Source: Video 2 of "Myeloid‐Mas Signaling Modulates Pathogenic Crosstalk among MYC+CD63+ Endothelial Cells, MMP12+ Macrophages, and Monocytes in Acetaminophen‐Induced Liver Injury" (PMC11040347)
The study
The authors give mice an acetaminophen (APAP) overdose, intraperitoneally after overnight fasting (standard dose 300 mg/kg), and test what the receptor Mas, encoded by Mas1, does in the injured liver's cell environment.

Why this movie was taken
To look at macrophage polarization markers in exposed livers of living, anaesthetised mice by DAOSLIMIT, a fast 3D light-field microscope. Antibodies injected into the tail vein label CD31 (blue, endothelial cells), F4/80 (red, macrophages), CD80 (green, used as an M1-type marker) and CD163 (magenta, used as an M2-type marker). The opening frame shows two 3D volumes: WT-APAP (left) and Mas1-/- APAP (right, no Mas1 anywhere). The closing frame shows four: these two on top, Mas1f/f APAP (control) and LysMcre Mas1f/f APAP (Mas1 removed in myeloid cells) below. White arrowheads are the authors' additions. The printed clock runs from 24:00:00 to 24:05:20 and probably counts from APAP; it may restart between segments. Played at ×100; volumes 20 or 30 s apart. Scale bar 50 µm.

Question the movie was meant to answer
Which polarization markers do liver macrophages carry after APAP, and does this differ between genotypes?

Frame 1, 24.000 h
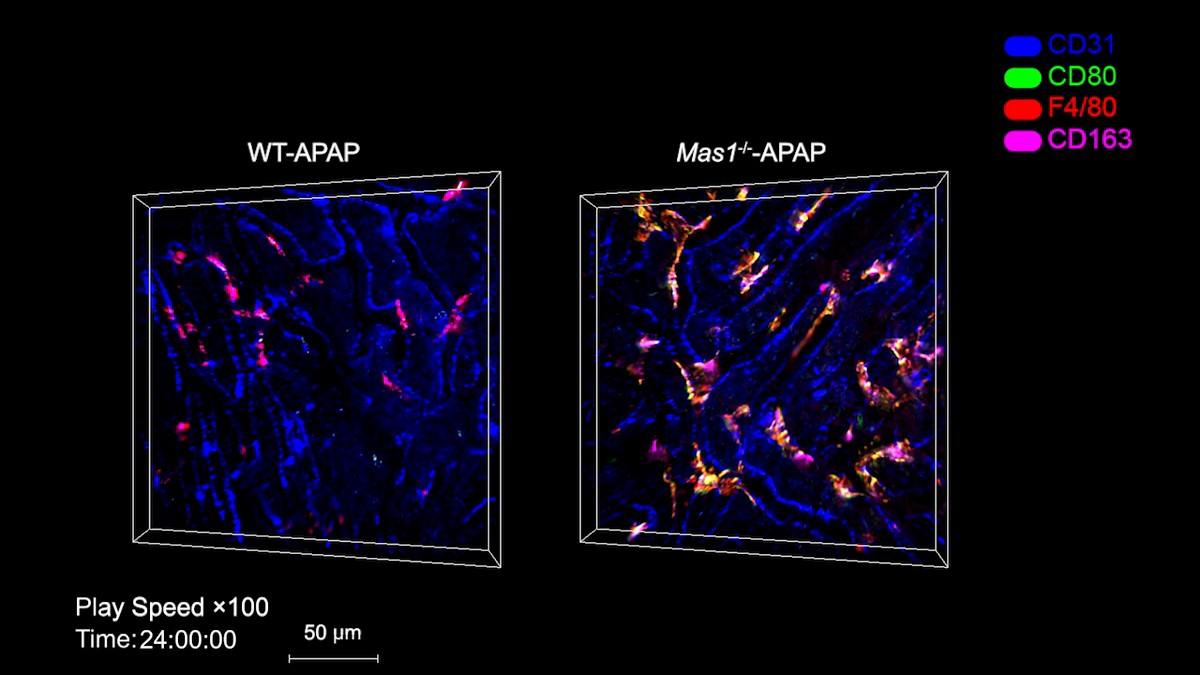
The liver's sinusoids carry blood between plates of hepatocytes, with macrophages lodged along their walls. CD31 outlines these channels as paired, roughly parallel endothelial walls; the unlabelled spaces between are probably mostly hepatocytes. In APAP overdose generally, hepatocytes convert the drug to NAPQI, which depletes glutathione and kills cells around the central veins. Resident Kupffer cells decline while recruited monocytes become macrophages that first inflame, then clear debris and support repair. Mas, the angiotensin-(1-7) receptor, usually opposes inflammatory signalling, so the experiment asks whether its loss changes the macrophages' state.

At about 24 h, the genotypes already differ. In WT liver, macrophages are sparse, small or slender along the sinusoids, carrying F4/80 with CD163 and little CD80, an M2-type pattern. In Mas1-/- liver, they are more numerous, larger and often branched, and many add strong CD80 to F4/80 while CD163 persists, in places as CD163-rich patches. That is a mixed state rather than a clean M1 switch, perhaps cells activated by heavier injury or caught between programmes. F4/80 cannot separate Kupffer cells from recruited macrophages, and with one field per genotype, local position in the lobule or antibody access could contribute.

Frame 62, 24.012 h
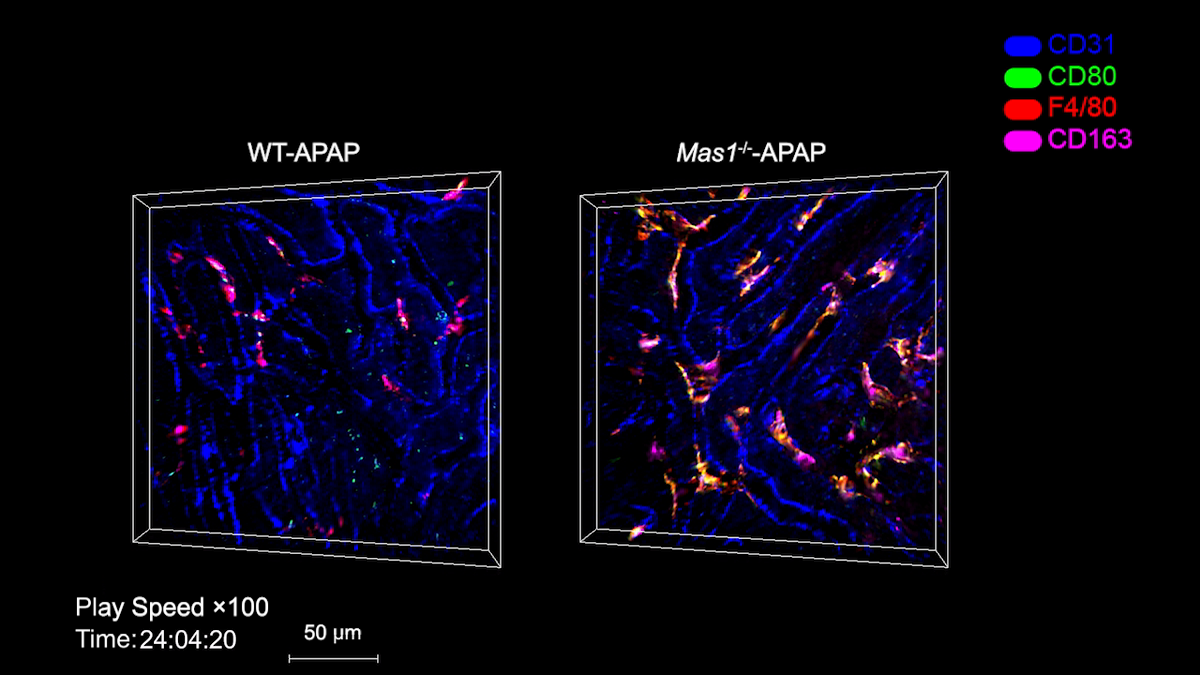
In both livers the macrophages stay anchored along the sinusoids for just over four minutes, and none visibly crawls away, arrives or divides. The endothelium and macrophages drift together by about 1 µm, so the small displacements are tissue movement, not crawling. Holding position in channels that normally carry flowing blood suggests firm adhesion to the sinusoid wall, although blood flow itself is not labelled here. Small changes in the outlines of the branched Mas1-/- cells do not show lasting extension or retraction.

The marker contrast holds too: F4/80 with CD163 in WT, and added CD80 on many Mas1-/- macrophages. Changing surface CD80 or CD163 through new gene expression generally takes hours, so this difference was probably set up before imaging began.

In WT, CD80-channel specks increase about fourfold among the sinusoids, rising steadily from the start, and a faint ring of them beside one macrophage brightens. Small CD80 spots also brighten on a few WT macrophages, which otherwise stay low in CD80. More than half of the specks are still in place in the next volume, so most are not flowing past. Antibody binding or clumping, arrested platelets or cell fragments could explain them better than WT macrophages turning M1-like within minutes.

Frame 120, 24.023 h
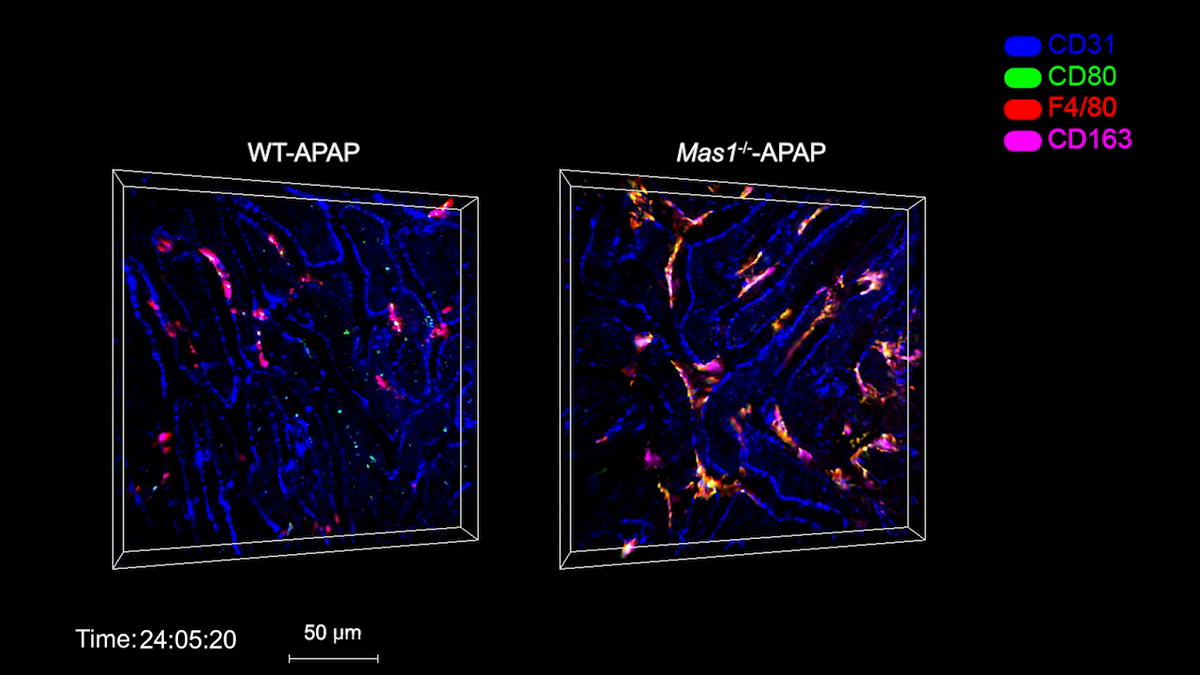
Neither liver visibly changes its macrophage state here. The clock advances only one minute and then stops while the volumes are turned, so the apparent shifts in cell shape and spacing are changes of viewpoint, not migration.

The new angles do strengthen the mixed-state reading. On the Mas1-/- macrophages, nearly all bright CD80 stays on bodies and branches that also carry F4/80 or CD163 as the view tilts, so many of these cells probably carry all three markers, rather than separate M1-like and M2-like cells lining up in depth. The tilt is modest, so tightly apposed neighbours remain possible. WT macrophages still show F4/80 with CD163 and little CD80 from every angle, apart from small spots.

In WT, the speckled ring stays beside its macrophage, about 6 µm across and low in F4/80. Its specks also overlap the CD31 channel. Its position and size alone do not make it a cell: a small leukocyte, a platelet cluster, antibody aggregates or an optical artefact would each fit, so it says nothing reliable about polarization.

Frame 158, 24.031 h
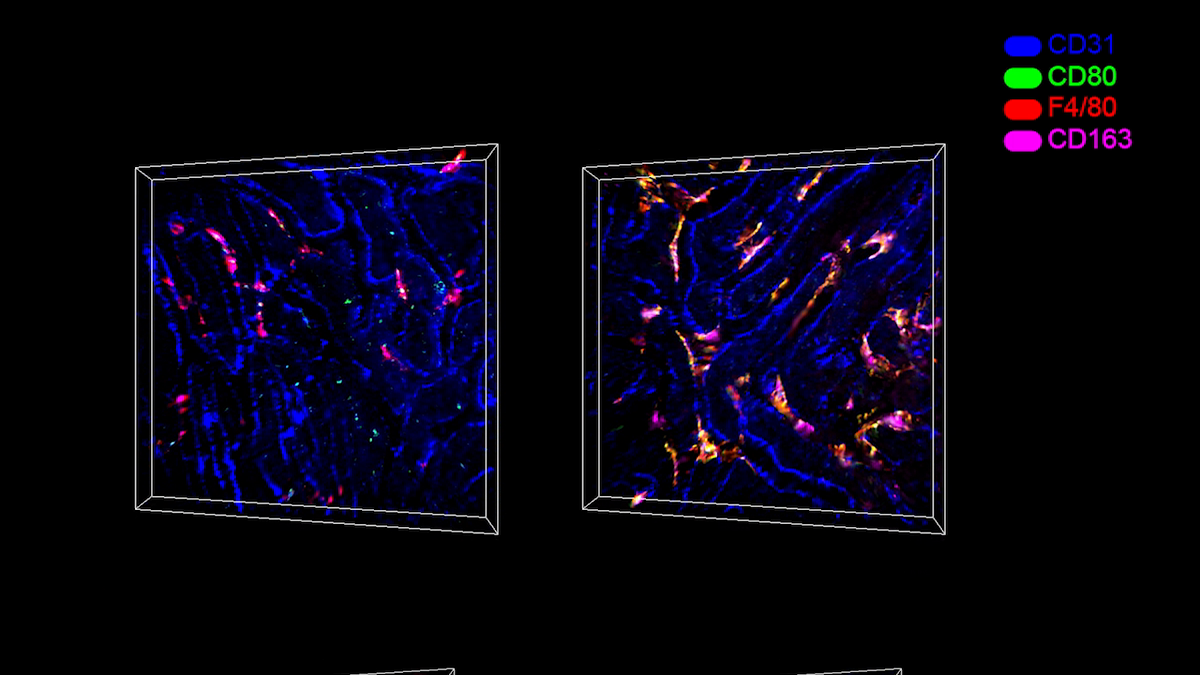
The macrophages are not shown doing anything new here: the clock stays at 24:05:20 while both volumes turn through face-on to the opposite tilt, then leaves the screen, so this is the same moment seen from another side.

That wider range of angles supports the mixed-state reading. Most Mas1-/- macrophages still carry CD80 with F4/80 and CD163 along the same branches, which makes chance overlap in depth less likely. The blend is uneven, though: one elongated body near the centre stays CD80-rich at one end and CD163-rich at the other from both sides. It could be two macrophages in contact in different states, or one cell with unevenly bound antibody.

WT macrophages keep F4/80 with CD163, with at most small CD80-bright spots on a few. The speckled ring beside one keeps its outline from every side, so it is not scattered specks lining up by chance, but a fixed optical artefact would keep its outline just as well as a small cell.

Two more volumes are just entering, with no cells visible yet. They should test whether losing Mas in myeloid cells alone is enough.

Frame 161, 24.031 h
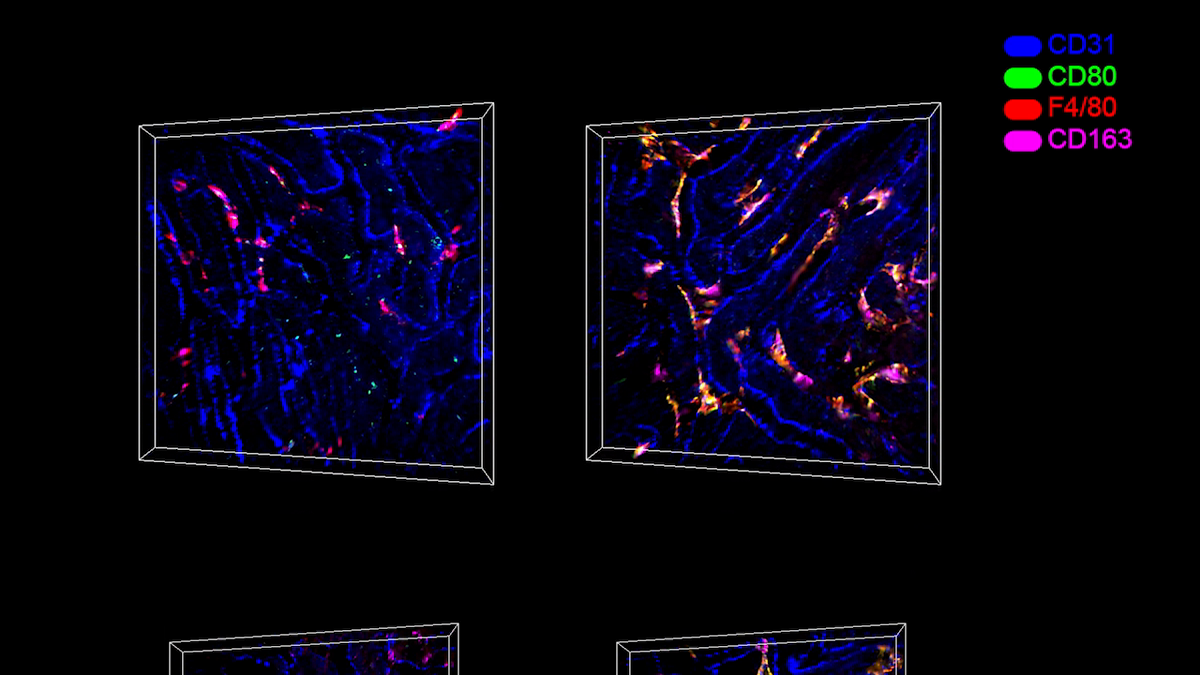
The macrophages in the two upper livers do not change, since only the display moves, with the clock now off the screen and no new volume shown. What is new is a first strip of tissue from the lower pair, which by the closing layout should be the Mas1f/f control and the LysMcre Mas1f/f liver.

In the strip of control liver, the few macrophages carry F4/80 with CD163 and no obvious CD80, resembling WT. In the strip of myeloid-knockout liver, a cluster near one corner already combines CD80 with F4/80, and another cell is rich in CD163 with some mixed signal, resembling Mas1-/-.

If the rest of the volumes agree, losing Mas in myeloid cells would be enough to bring on the mixed state, without its loss from hepatocytes or endothelium. LysMcre also acts in neutrophils, so the effect need not arise wholly within macrophages. A strip holding only a few cells is too little to judge number or frequency.

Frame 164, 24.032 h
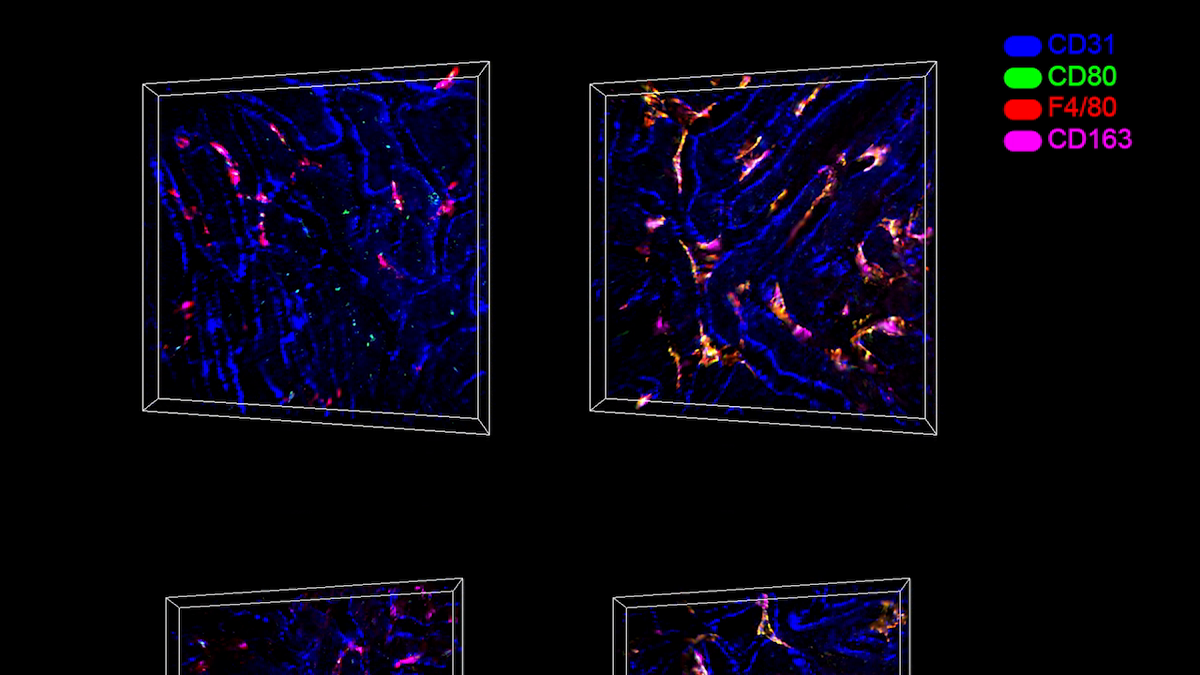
The macrophages in the upper livers show no change; only the display slides up, uncovering more of the lower pair. The wider strip supports the idea that losing Mas in myeloid cells is enough for the mixed state.

In the myeloid-knockout liver, the cell earlier called CD163-rich now proves to be Y-shaped: CD163 dominates its tip, while its stem and lower arms add CD80 to F4/80. It probably straddles a sinusoid junction. Another cell just appearing below carries strong CD163 with mixed signal, and the corner cluster keeps CD80 with F4/80.

The control liver holds more macrophages than the first strip suggested, mostly small, with F4/80 and CD163. Apart from a few pale spots where markers may overlap, they show little CD80. Marker state therefore separates this pair more clearly than cell number so far, though most of both volumes is still hidden.

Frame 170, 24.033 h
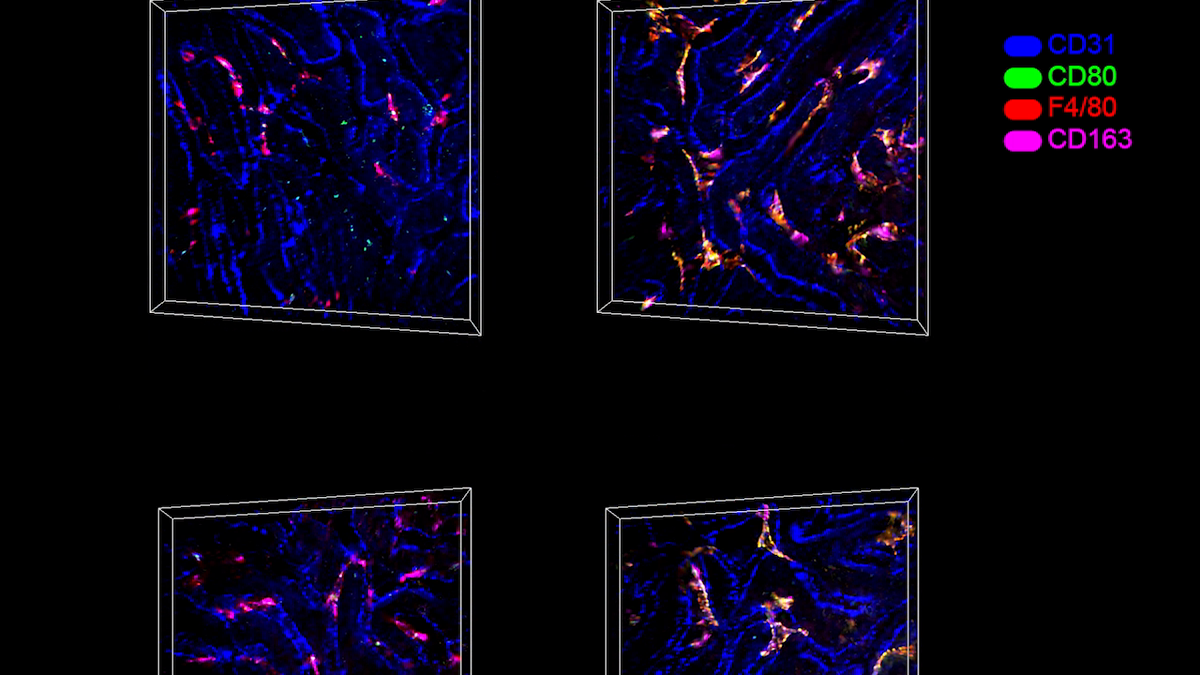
The macrophages do not visibly change; more of the lower pair is uncovered, and it strengthens the case that losing Mas in myeloid cells is enough for the mixed state. In the myeloid-knockout liver, the CD163-rich cell that was just appearing proves to be long and lies along a sinusoid, with CD80 and F4/80 blended along its length. A branched macrophage, or a tight group, beside it is CD80-rich at its upper end and richer in CD163 in its lower arms. Another CD80-rich body is entering at the edge.

Control macrophages still pair F4/80 with CD163 and show little CD80, but calling them mostly small was premature: several are elongated, and some line both sides of a sinusoid-like channel or loop. They also look at least as numerous as the myeloid-knockout cells so far. Elongation and abundance therefore vary without Mas loss, making CD80 the more consistent difference. Nearly half of each lower volume remains hidden.

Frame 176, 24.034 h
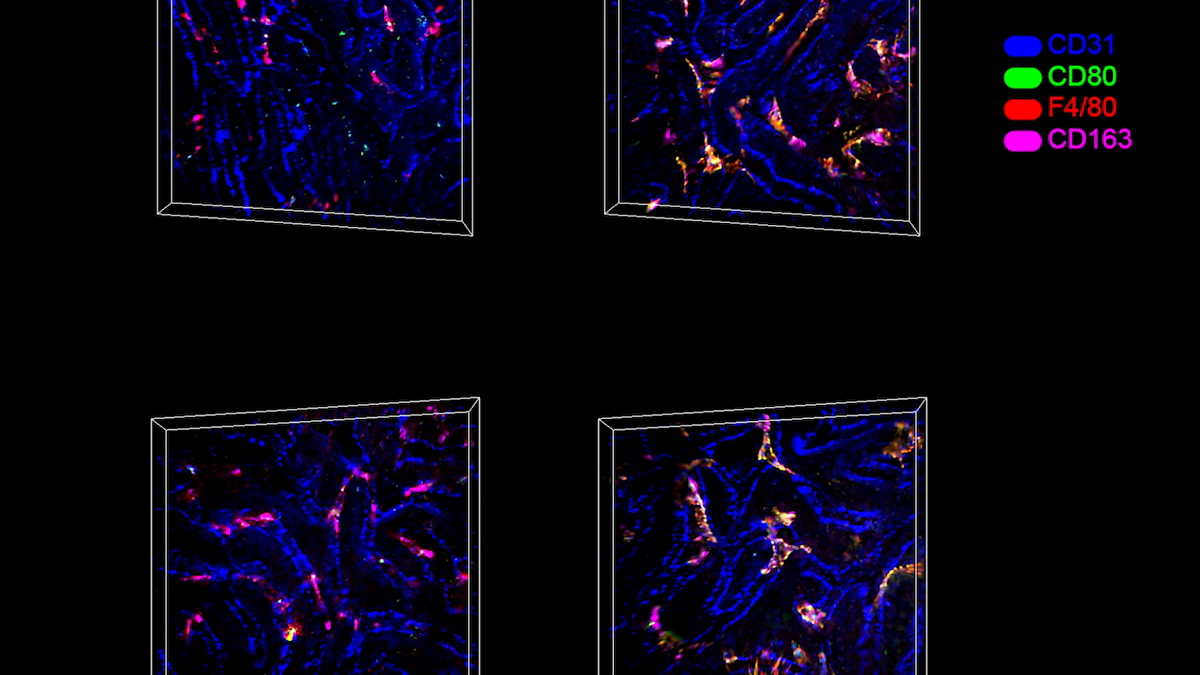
The macrophages again hold still, with no change beyond the display sliding, but the newly uncovered tissue adds to both sides of the comparison. In the myeloid-knockout liver, the CD80-rich body at the edge proves to be a curved band, with CD80 and F4/80 blended along it. It follows a rounded CD31 contour, so it is probably one or more macrophages moulded to a vessel wall. Below, a compact cell carries all three markers, a further mixed group is entering, and a CD163-rich cell sits beside a dim CD80-bearing patch. The mixed state therefore recurs across this field, though unevenly from cell to cell.

The control liver now shows a clear exception: one macrophage has a bright spot combining CD80 with F4/80, while its neighbours keep F4/80 with CD163. Macrophages with Mas can thus apparently carry CD80 too, unless the spot is trapped antibody or autofluorescent debris. Mas loss looks more like a shift in how many macrophages carry CD80 than an all-or-none switch.

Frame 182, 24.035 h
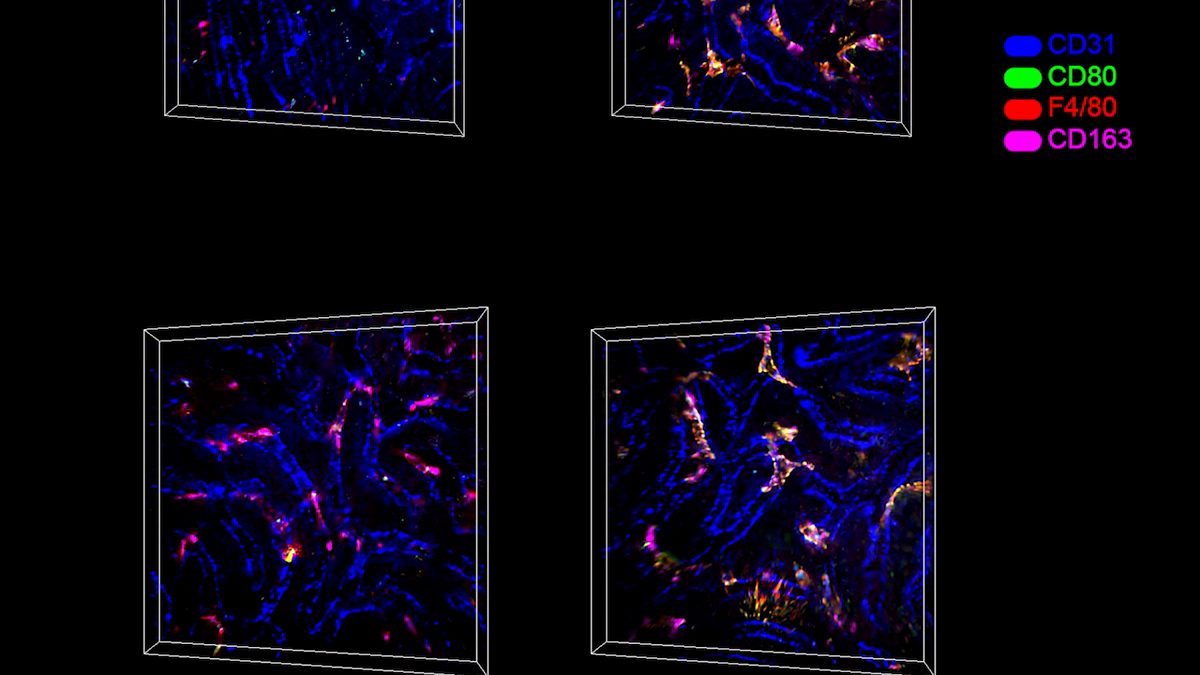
The macrophages stay in the same frozen moment, but with the lower livers now almost fully uncovered, the comparison holds across the field. In the control, the added tissue contains few macrophages: a small branched one and a few slender ones with F4/80 and CD163, with only a slight CD80-like spot at one tip. The bright CD80 spot seen earlier therefore remains a rare exception.

In the myeloid-knockout liver, the mixed group that was entering needs correcting: much of it is a fan of fine streaks carrying CD80 and F4/80, unlike an ordinary macrophage body. It could be macrophages packed around dying tissue, but autofluorescent debris or a light-field reconstruction artefact is at least as likely, so it is weak evidence for the mixed state. Beside it, an elongated group blends CD163 with mixed signal, while a cell at the lower edge is mainly CD163-rich. Macrophages in this liver thus do not all become CD80-rich. Some may still have Mas: in other inflammation models, LysMcre leaves its target gene intact in many newly elicited F4/80-high macrophages (PMC4161449).

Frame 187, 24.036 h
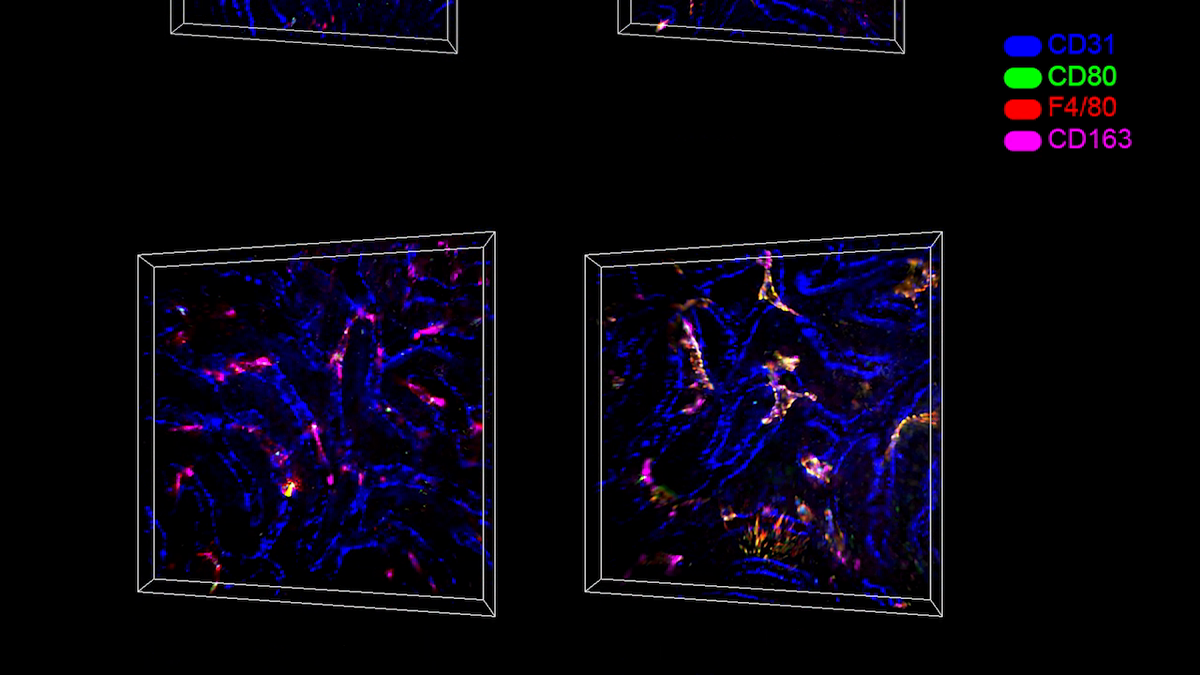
The macrophages show no new behaviour; both lower livers are now visible to their edges, and the small apparent changes in shape come from the display sliding and turning. The last strip adds little beyond a small F4/80- and CD163-bearing body at the knockout's lower edge, so the contrast stands. Most control macrophages carry F4/80 with CD163, while many Mas-deficient ones add CD80, often along whole bodies and branches.

With both fields complete, macrophages look no more numerous in the myeloid knockout than in its control, although several knockout cells are bulkier and brighter. The marker shift therefore recurs in both knockout comparisons, but the greater abundance seen in Mas1-/- liver does not. Mas on non-myeloid cells might limit macrophage recruitment or injury, but differences between single fields could explain this equally well. The fan of streaks persists unchanged, leaving its origin unresolved.

